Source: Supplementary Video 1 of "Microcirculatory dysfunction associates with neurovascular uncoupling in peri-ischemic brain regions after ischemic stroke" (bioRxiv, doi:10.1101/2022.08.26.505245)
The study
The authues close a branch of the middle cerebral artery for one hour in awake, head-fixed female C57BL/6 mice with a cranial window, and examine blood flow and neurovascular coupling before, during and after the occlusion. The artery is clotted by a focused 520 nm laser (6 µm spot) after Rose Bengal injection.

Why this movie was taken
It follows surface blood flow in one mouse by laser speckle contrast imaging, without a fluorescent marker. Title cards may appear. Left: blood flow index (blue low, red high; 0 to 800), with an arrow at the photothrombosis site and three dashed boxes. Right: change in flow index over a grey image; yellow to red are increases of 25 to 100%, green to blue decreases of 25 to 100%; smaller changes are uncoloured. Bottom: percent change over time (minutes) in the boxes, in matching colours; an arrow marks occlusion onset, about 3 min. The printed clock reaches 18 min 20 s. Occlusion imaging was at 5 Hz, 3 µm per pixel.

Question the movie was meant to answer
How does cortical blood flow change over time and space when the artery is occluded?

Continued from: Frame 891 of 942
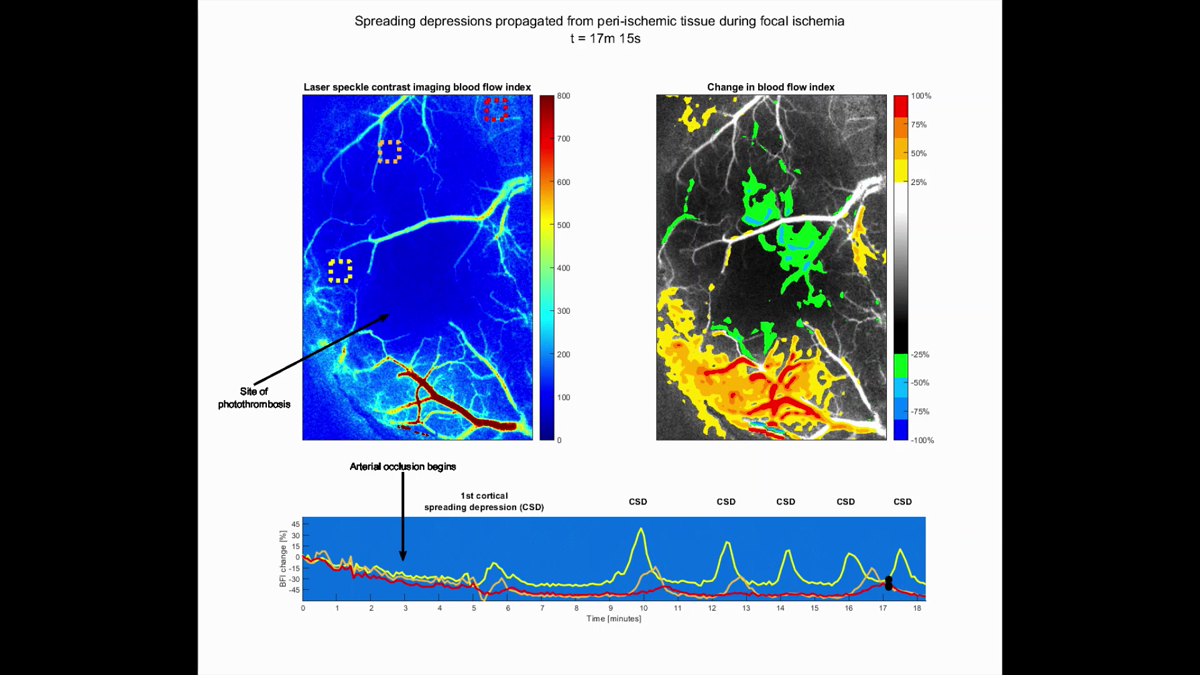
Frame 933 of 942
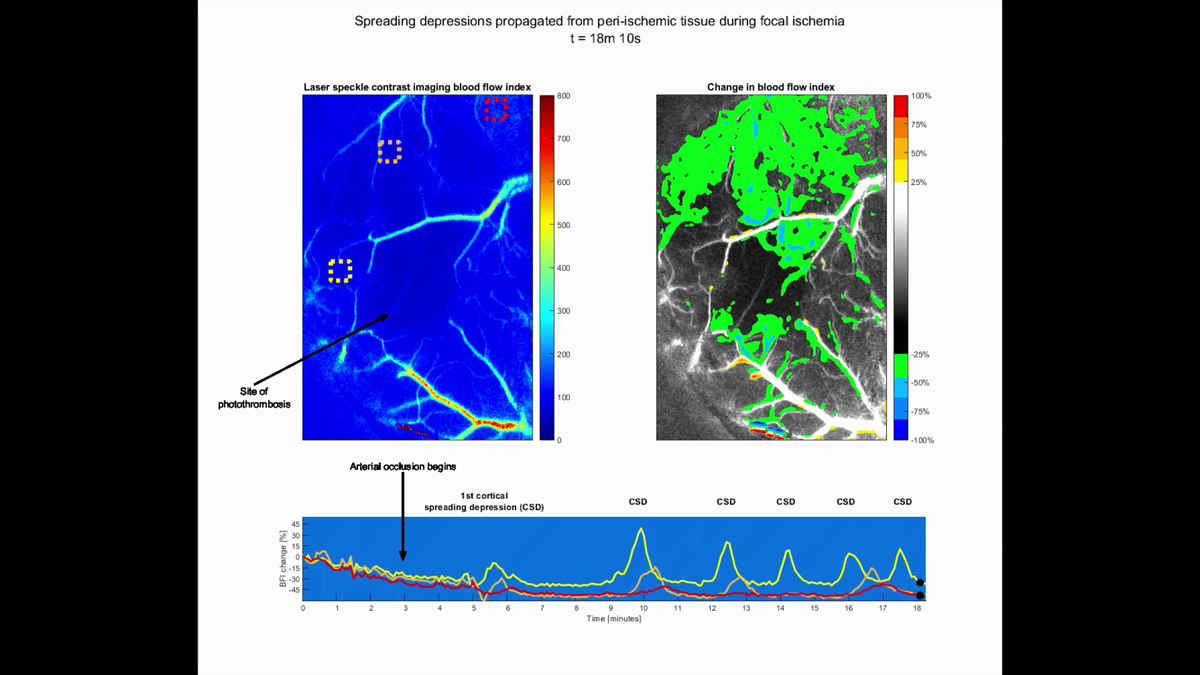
The sixth disturbance stops at the trunk tip, as the fourth did, while the fifth probably finishes its circuit of the core. At 17 min 30 s the better-supplied tree gains over 75% in places and the yellow-box flank dilates to the trunk tip; the yellow box peaks near +10%, then returns to about -35%. Orange-box tissue, which responded only about 50 s before, instead slides into deeper oligemia, near -50%. Across the series it has skipped the waves that followed soonest after its own last response, which favours refractory cells or vessels.

On the opposite flank, hyperemia starts at the trunk's root, apart from the tree, spreads toward the tree and fades first at the root. That direction now favours the fifth wave as what cleared this flank's oligemia.

By 18 min 10 s oligemia fills the trunk side and deficits widen at the core's tree-side edge. The target artery is faintly traceable again, but the core remains starved. If its cells still take part, each wave would add pump demand without restoring supply.

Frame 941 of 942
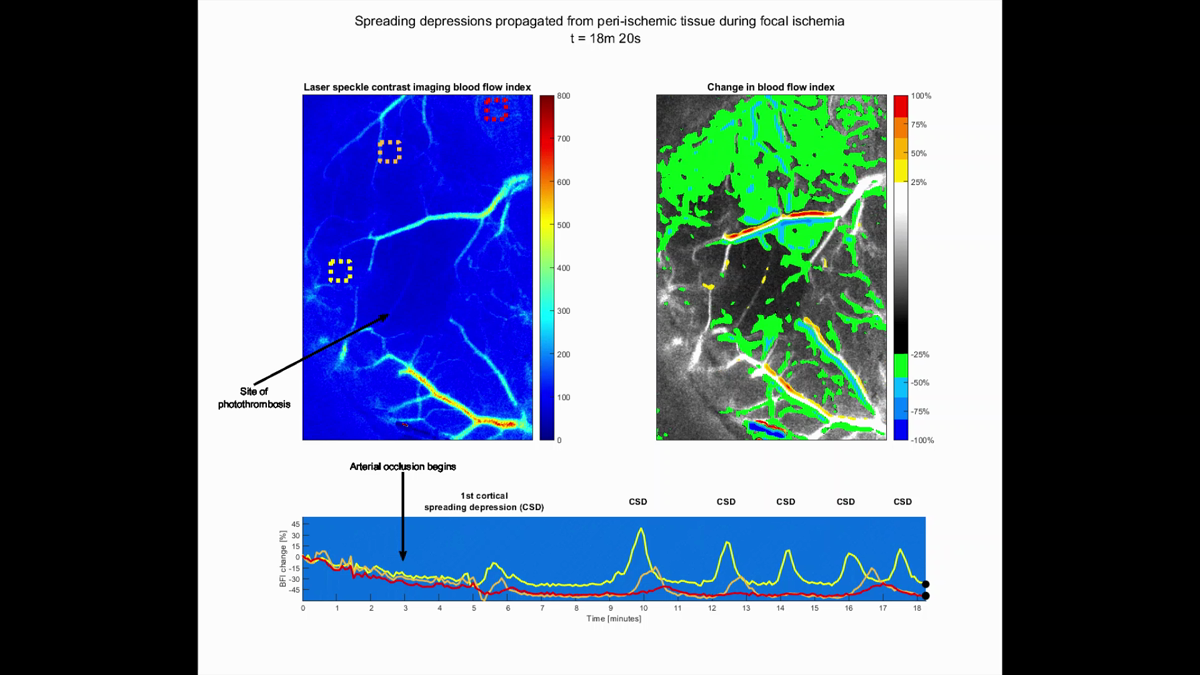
The cortex ends the movie in the oligemia after its sixth disturbance, with the core still starved and no new wave leaving its rim. The boxes stay flat, yellow near -37% and orange and red near -50%, while deficits deepen along small vessels on the trunk side and begin to appear on the core's opposite flank. Reconstriction there probably follows that flank's later dilation. The target artery regains a thin thread of flow, with short stretches more than 25% up, but again the tissue around it gains nothing.

The trunk and two other large vessels now show a gain on one edge and a loss on the other, which means they shifted sideways. Summed across its width, the trunk carries slightly less than when the waves began. The deficit in the fine twigs beside it is more than a shift, because those twigs have carried almost no flow since the second wave.

Overall, one occlusion created a fixed core plus repeated waves of brief hyperemia, strongest where inflow remained, each giving way to undersupply.

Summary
Surface arteries feed the cortex through penetrating arterioles, and collaterals can partly replace a lost branch. Rose Bengal photothrombosis made the target artery unstable by 1 min 15 s. By 3 min 15 s it had failed, and a compact ischemic core formed between the clot and the large trunk, probably a draining vein, because the artery's end twigs cross it and its flow follows the artery's. From about 5 min, six flow disturbances travelled beside the core, consistent with the spreading depressions labelled by the authors, although electrical activity was not recorded. The first mixed a collapse of flow on the trunk side with a gain in the better-supplied tree. Later waves were mainly brief hyperemias. The box nearest the clot peaked at about 5 min 35 s, 9 min 55 s, 12 min 30 s, 14 min 10 s, 16 min and 17 min 30 s, so the intervals shortened from over 4 min to about 1.5 min. Arterioles probably dilated as cells depolarized, then reconstricted, leaving oligemia. The artery reopened intermittently, but the core stayed starved. At 18 min 20 s the nearest box was near -37% and the other two near -50%.

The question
The movie answers this partly. Flow falls deeply and persistently in a local core (frames 205 and 241), while surrounding tissue passes through repeated travelling responses. The second and fifth reach the nearest, middle and farthest boxes in order, and weaken with distance (frames 551 to 633 and 891). Near the core, sign and size vary by place and time: trunk-side tissue first collapses (frame 355), then later gains. Oligemia follows (frames 633 and 941). However, the boxes had already fallen about 25 to 35% by 3 min, so their loss cannot all be credited to the occlusion. This is one mouse, the movie ends before reperfusion, and flow alone cannot prove depolarization or show whether the first wave began outside the core, since core flow dipped too.

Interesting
First, trunk-side tissue around the middle box skips the fourth and sixth waves, which came soonest after its own last response. Its cells may be refractory, or its vessels unable to dilate. I am moderately sure of the pattern, not the cause. Imaging potassium or calcium with flow, while triggering waves at set intervals, would separate these.

Second, near 7 min 35 s only the artery's side twig refills, with a local gain, while the main branch reopens near 10 min 55 s and 14 min 50 s with little or no gain in the core. The trunk carries about 20% more while the main branch is open and loses it on closure, so blood crosses to it somewhere. Core capillaries may be plugged or pericytes constricted, and small gains could be missed. I am fairly sure of the mismatch. Two-photon imaging of capillary red cell flow would test it.

Third, the fifth wave travels one way, and hyperemia around the sixth wave also starts at the trunk's root, apart from the tree, about 15 s after the farthest box peaks. It may be the fifth wave completing a circuit of the core, or a second origin; the order favours a circuit, but I am unsure. Wide-field calcium imaging would trace the front.

